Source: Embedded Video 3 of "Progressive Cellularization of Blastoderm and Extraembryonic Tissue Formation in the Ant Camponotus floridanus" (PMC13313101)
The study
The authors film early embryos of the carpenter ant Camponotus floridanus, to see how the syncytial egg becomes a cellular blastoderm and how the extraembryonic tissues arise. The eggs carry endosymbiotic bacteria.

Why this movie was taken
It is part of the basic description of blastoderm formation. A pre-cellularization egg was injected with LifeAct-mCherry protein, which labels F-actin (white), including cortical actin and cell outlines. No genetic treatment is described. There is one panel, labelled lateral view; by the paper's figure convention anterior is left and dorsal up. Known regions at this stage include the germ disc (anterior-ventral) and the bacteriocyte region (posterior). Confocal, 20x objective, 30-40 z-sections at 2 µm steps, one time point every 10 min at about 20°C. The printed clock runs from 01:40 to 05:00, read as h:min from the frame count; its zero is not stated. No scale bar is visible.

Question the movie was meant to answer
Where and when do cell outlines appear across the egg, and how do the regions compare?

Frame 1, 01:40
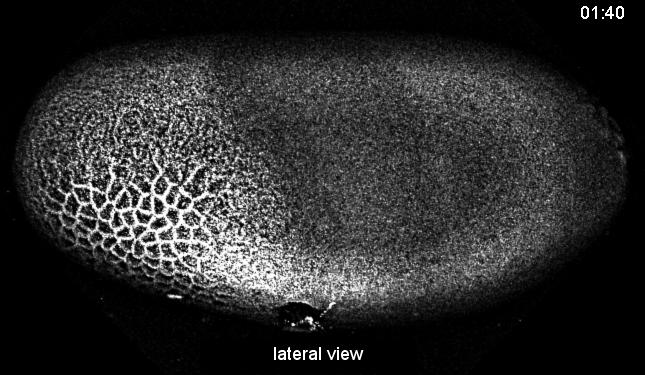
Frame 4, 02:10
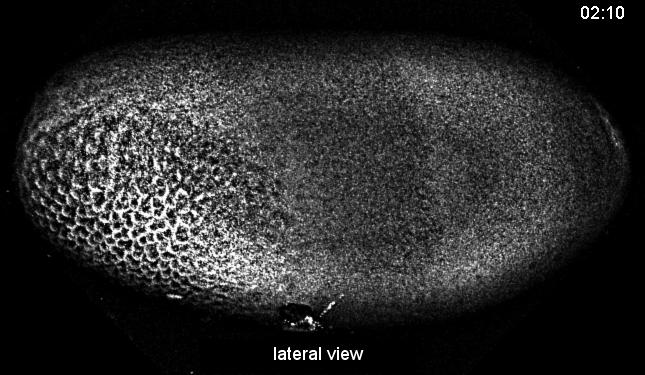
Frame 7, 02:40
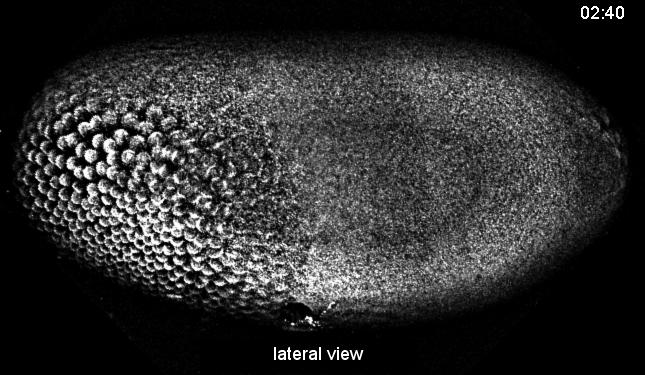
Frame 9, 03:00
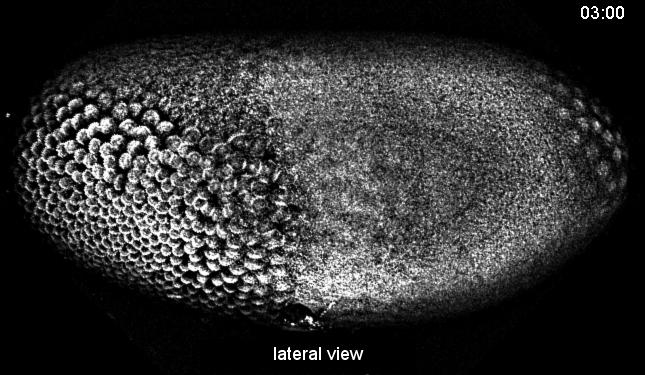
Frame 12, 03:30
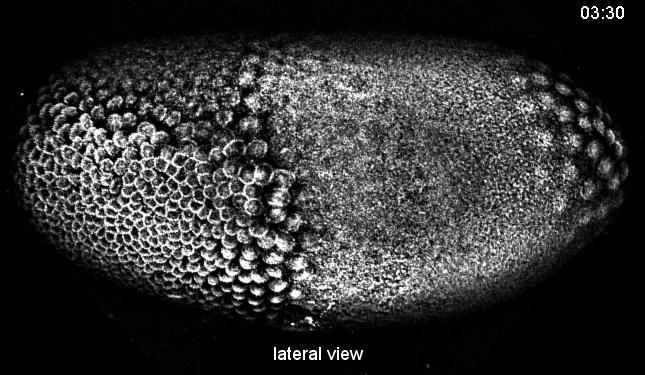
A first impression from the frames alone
Cortical partitioning starts separately at the two ends, and the middle builds outlines last and in place. Seen: the germ disc has a lattice at 01:40. The posterior pole grows its own dome field from 02:30-03:00 while the cortex between them has no outlines. Central outlines start as scattered actin segments at 04:10, several compartment widths ahead of the disc margin. Inference: one sweep outward from the disc cannot explain this order, so local nuclear arrival or regional cytoplasm probably sets each schedule. Known: the Drosophila blastoderm cellularizes almost synchronously, so a stagger of hours within one egg is notable.

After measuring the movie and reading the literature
Ant egg cellularizes from two ends, as published
In this carpenter ant egg, cell outlines appear first at the front underside and separately at the rear, and a band towards the rear is left unpartitioned longest, which the source paper already reports as its main result.

The egg of this ant is not divided into cells all at once. The first reader saw outlines at the anterior-ventral disc, a separate dome field at the posterior pole, and a middle that followed late and in place. Separate fields hold in 3 of 3 embryos. The order 'ends first, middle last' holds in only 1 of 3, and the two-ended result is already the headline of the source paper.

What could not be tested comes first. No movie has a nuclear or membrane channel, so what sets each region's schedule is open. The hidden face of this embryo was not imaged. Supporting Figure S1 could be read only by its legend.

Supporting File 4 holds the first 90 minutes of the same embryo. In the joined series the disc begins at 00:40-00:50. Small lobes are already on the posterior rim at 00:50-01:00, nearly two hours before the dome field the reader timed. They fade by 02:10 and the bigger dome field follows by 03:00. They may be pole cells, which the authors say form earlier and independently, or bacteriocyte caps, as the tint in Figure 2a' implies.

The middle is not silent until 04:10. In this one embryo, persistent pattern appears at x=320 at 02:20, 400 at 02:50, 440 at 03:30 and 480 at 04:00, and from the rear at 540-580 at 03:00 and 500 at 03:50. The order fails closer to the disc (x=220-300), and a coarser measure finds no order within x=310-430. Ordered onset fits two opposing fronts, but a graded local schedule would look the same. The band near x=480, where the germline capsule later lies, is last, not the middle as a whole.

Sharp outline segments do show several compartments ahead of the disc margin, so outline closing is patchy, as the reader said.

In the dorsal and ventral embryos, flank and ventral trophocytes precede the bacteriocyte domes, 2 of 2 against 'middle last', by eye and from other angles.

A single sweep from the disc is therefore unlikely, as the reader inferred. Fixed embryos show regional nuclear density and the authors note early differences in cortical actin, but neither tests the cause.

The abstract, section 2.2, Figure 2 and the graphical abstract state and draw the result, including the Drosophila contrast. Not found in the text read is the faint early central pattern that does not map onto the final compartments, a weak signal from one embryo.

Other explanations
(a) The middle forms in place, with no travelling front. FOR: isolated segments ahead of the margin, near-simultaneous ventral belt, equal energy onset in two central zones. AGAINST: ordered pattern onset at x=320-480 in 1 embryo, which a graded local schedule would also give. About 0.4.
(b) Timing set by local nuclear arrival. FOR: fixed Figure 3 shows regional nuclear density. AGAINST: at stage 4 nuclei already lie across much of the surface, including the middle. Needs a nuclear channel; cannot be run. Cannot tell.
(c) Regional cortical state. FOR: text reports higher cortical actin beforehand in the anterior and the future capsule. AGAINST: the capsule is late. Cannot tell.
(d) Early posterior lobes are pole cells, not bacteriocyte caps. FOR: compact posterior cluster from 00:00 in the dorsal embryo; white arrowheads mark pole cells, which form earlier and independently. AGAINST: Figure 2a' tints that rim bacteriocyte green at 1 h 40, and the lobes first show at 00:50. About 0.5. If true, the first posterior blastoderm onset is 02:40-03:00, close to the reader's time.
(e) Display, drift or focus artefact. About 0.03.
(f) A continuous front on the hidden face. AGAINST: dorsal and ventral views show no early link, but they are other embryos; the hidden face of this one was not imaged. About 0.1.

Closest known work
PMC13313101 (opened), the nearest: same embryo, same two-ended conclusion. Left as new: only onset measurements in 1 embryo, and a faint early central pattern. PMC3009655 (opened by keyword): C. floridanus bacteriocytes at later stages; the passages returned give no cellularization timing. PMC12505272 (opened by keyword): honeybee live imaging; cellularization onset at 10 h, and the passage returned reports no two-ended order. Nakao 2021, Bombyx mori, progressive anterior-to-posterior cellularization: known only as cited in the source, not opened; a search did not return it. Chen et al. 2025 developmental table (Qeios): cited in the source, not opened.

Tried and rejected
Spacing from the autocorrelation ring gave unstable peaks (26-38 px central, 15-33 px disc) and is not used. Ridge-segment counts are confounded by granular cortex after 03:40 and only back what the eye sees. The shift search often hit its limits at low correlation, so those shifts mean nothing. The simple energy threshold gave 03:00 for both x=310-360 and x=370-430, so it does not support an order there. Post-tip energy includes the egg edge (baseline 0.13) and its crossing is marginal, so the early lobes rest on the eye. No measurement assigns the early lobes to pole cells or bacteriocytes. Not run: column onsets in the dorsal and ventral embryos.

